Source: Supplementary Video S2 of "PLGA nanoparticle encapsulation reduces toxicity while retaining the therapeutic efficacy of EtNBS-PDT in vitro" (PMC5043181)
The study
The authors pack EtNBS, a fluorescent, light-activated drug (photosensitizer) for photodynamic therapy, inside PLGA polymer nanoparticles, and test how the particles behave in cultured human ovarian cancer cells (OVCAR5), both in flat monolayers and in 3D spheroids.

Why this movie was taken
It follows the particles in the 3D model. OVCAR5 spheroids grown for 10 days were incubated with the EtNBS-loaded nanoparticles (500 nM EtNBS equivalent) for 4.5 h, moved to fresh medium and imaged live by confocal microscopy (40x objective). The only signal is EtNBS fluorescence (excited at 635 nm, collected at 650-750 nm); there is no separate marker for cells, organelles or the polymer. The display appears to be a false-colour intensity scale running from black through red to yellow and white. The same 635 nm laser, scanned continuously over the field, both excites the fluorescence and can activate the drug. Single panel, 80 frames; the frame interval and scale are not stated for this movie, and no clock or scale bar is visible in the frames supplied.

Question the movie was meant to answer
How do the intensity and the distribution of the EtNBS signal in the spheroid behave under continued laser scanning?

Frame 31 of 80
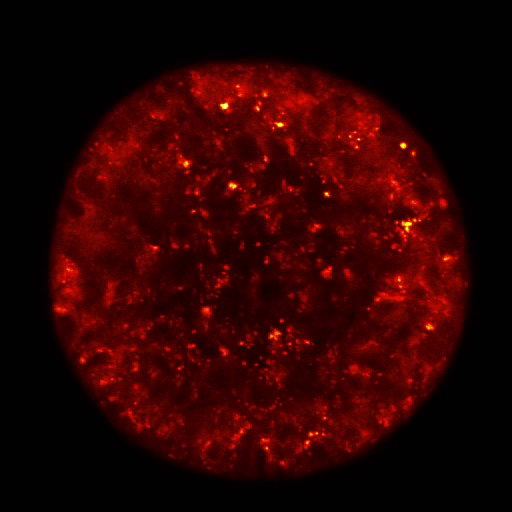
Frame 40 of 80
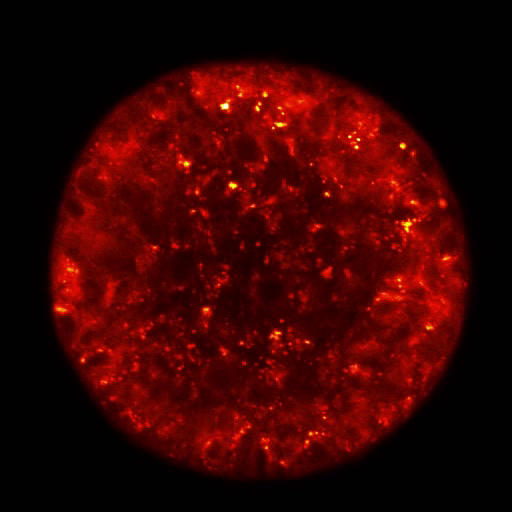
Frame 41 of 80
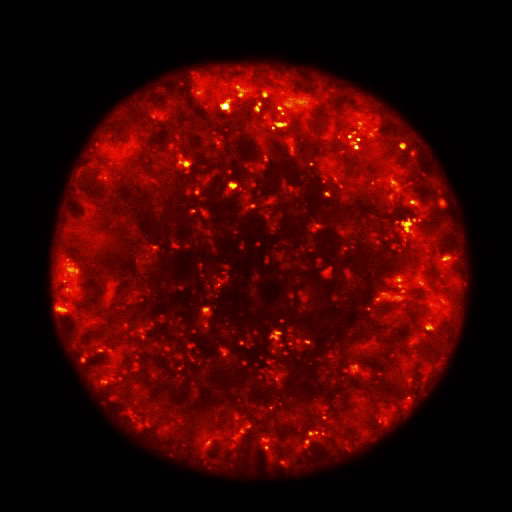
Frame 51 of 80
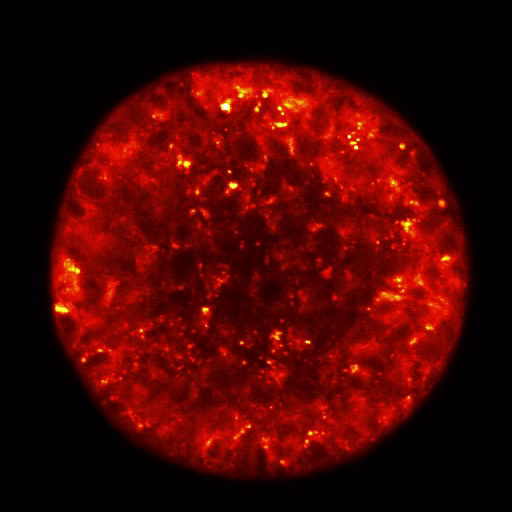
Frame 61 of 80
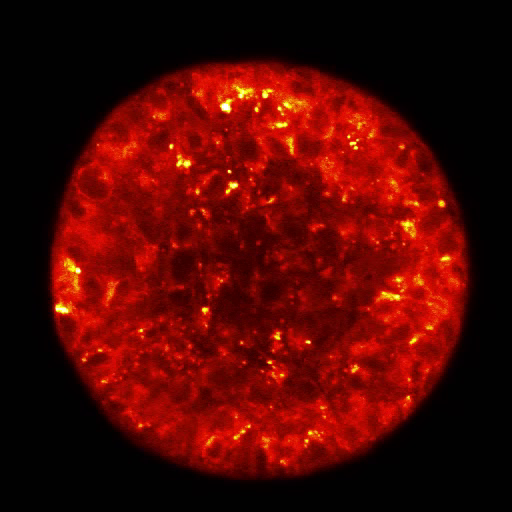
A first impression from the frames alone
One cell's vesicle group brightens together, rearranges, then dims while a patch beside it brightens. Seen: dim specks sharpen into several bright puncta around frames 28-41. They look larger, partly elongated or touching around frames 48-59, and change relative spacing. By frames 61-80 they are fewer or dimmer, while a granular patch just beside them is brighter. Nearby stores do not follow this time course. Inference: this could be one cell's stores passing through dequenching, swelling or fusion, then leakage and rebinding close by. That would be a complete release sequence within one cell. The near-synchrony suggests a cell-wide state, such as loss of vesicle acidity or a shared dose threshold, rather than independent vesicle failure. Alternatives are vesicles moving through the focal plane, or several vesicles drifting together.

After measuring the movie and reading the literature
Drug-filled vesicles light up and fade in turn
In one cluster of five drug-loaded spots in a tumour spheroid, the spots brightened under the red laser and reached their peaks at different times, and the bright patch beside them was already growing before most of them faded.

The cause cannot be tested on this file: there is no z-stack, pH dye, membrane-damage reporter or cell outline. What follows is timing, from five spots in one cluster.

EtNBS sits in lysosomes in a partly quenched form, and the imaging laser also releases it. The source paper reports this in bulk for monolayers and for this spheroid, and its Figs 3, 4 and 6 show localisation, the monolayer time course and the starting state. The question here was whether one cell shows a synchronised release sequence.

The spots are real. Five of five brighten and four of five clearly fade; the fifth loses only 17%. Drift and clipping are negligible. The movie steps up 11% between frames 40 and 41, but correcting for it leaves the background-subtracted peak times unchanged.

They do not peak together. Peaks are at frames 34, 38, 45, 47 and 65, and nine of ten pairs have non-overlapping intervals. In 30 of 30 analysis variants, B precedes A and C, and E follows them. The fifth, D, is fragile: it moves between frames 29 and 47, and to 51 in raw intensity. So three time groups are secure, not five.

Some results point towards a shared influence. Four spots fall within 13 frames, which random sets match 16% of the time. In the monolayer movie, neighbours peak closer together than chance. In this spheroid, eleven local clusters are no tighter than chance, but a related test had low power. Exact synchrony is rejected; a loose cell-level effect is not.

Nor is the group special: 111 of 900 tracks rise and fall. Fusion is not seen, though touching bodies are near the resolution limit; the elongated body is a pale bar that fills in place. One spot widens while bright and narrows while dimming, opposite to simple defocus, but movement of single vesicles in depth remains possible.

The patch brightens mostly while the summed spots are still rising, and at the whole-spheroid rate while they fall. These spots are therefore unlikely to be its main source. EtNBS is reported to reach mitochondria after light; whether the patch is mitochondrial is untested.

Best explanation: staggered dequenching and leakage, an inferred mechanism for an observed order. The nearest paper opened shows light-driven escape from individual endosomes with another dye. What remains new is the timed rise and fall in one spheroid cluster, a small addition of low interest.

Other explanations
1. Cell-wide trigger or shared dose threshold, with loose timing: about 17%. For: A-D within 13 frames, raw-intensity peaks of A, C, D at 46-51, S1 coherence. Against: B and E separate in 30 of 30 variants; in S2 eleven clusters of at least three transients (diameter up to 25 px) have mean range 20.4 vs 20.8 frames by chance (p = 0.43; 17 clusters at 35 px, p = 0.86). 3 of 11 clusters do span 10 frames or less. The related pairwise test has low power (0.47 when 60% of variance is shared), so these nulls are weak. Exact synchrony, as first read: about 3%.
2. Focal-plane movement of single vesicles: about 15%, not excluded. For: no z data, small local drift. Against: in-plane stability; C widens when brightest, opposite to simple defocus, though display nonlinearity could add to that.
3. Fusion: below 5%; no two separate bright puncta seen merging, but touching bodies are near the resolution limit.
4. The patch filled mainly by these puncta: about 10%. For: adjacent; B already fades from about 39 and D possibly earlier, while the patch grows. Against: summed puncta signal still rises over frames 11-40 and 41-52 while the patch gains most, and the patch gains at the spheroid rate when they fall. EtNBS is reported to move from lysosomes to mitochondria after light; that the patch is mitochondrial is untested.
5. Bleaching: may add to the fading, as in two dots outside the cell; cannot give the rise.
6. Display step: real, does not create the order.
Rivals 4-6 concern parts of the finding and are not exclusive of the others.

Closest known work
Nearest: PMC3056768 (opened by keyword): TMR-TAT escapes from individual endosomes in irradiated HeLa cells, many within seconds. Same: light-driven escape vesicle by vesicle. Differs: peptide dye, monolayer, no nanoparticle, no brighten-then-fade traces in the passages read. Left as new here: timed rise and fall for five EtNBS stores in one spheroid cluster.
PMC5043181 (opened, source): same movie, bulk description only.
PMC9965410 (opened, abstract and introduction passages): EtNBS leaves lysosomes and relocates to mitochondria after irradiation in HepG2; no single-vesicle timing there.
PMC11050357 (opened): TPPS2a in ovarian cells, puncta to diffuse with light and longer vesicle lifetime; redistribution not resolved in 3D.
PMC6951482 (opened): bulk in vivo intensity and lifetime rise on lysosome permeabilization.
PMC3158086 (opened): EtNBS in 3D ovarian models; cites its bursting out of lysosomes on red light.
PMC7793540, PMC13252647 (opened by keyword): photochemical internalization; no closer match.

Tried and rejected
Free-running tracks jumped between neighbours; anchored positions were used instead, chosen by eye. Local synchrony in S2: no excess (p = 0.22 all tracks, 0.86-0.90 transient tracks, 0.75 per pixel, 0.43 and 0.86 by cluster), with low power shown by injection. S1 gave the opposite result (p = 0.022 and 0.016; over all S1 tracks p below 0.001), and some of that could come from saturation in the all-track version. Patch gain matched to puncta loss: wrong time order. Drift and clipping: negligible. Equality of the cluster's SD (10.7) with the spheroid's (10.9) leans on E and D, so it is not used as the main argument. Nine literature searches, open-licence titles and abstracts only.

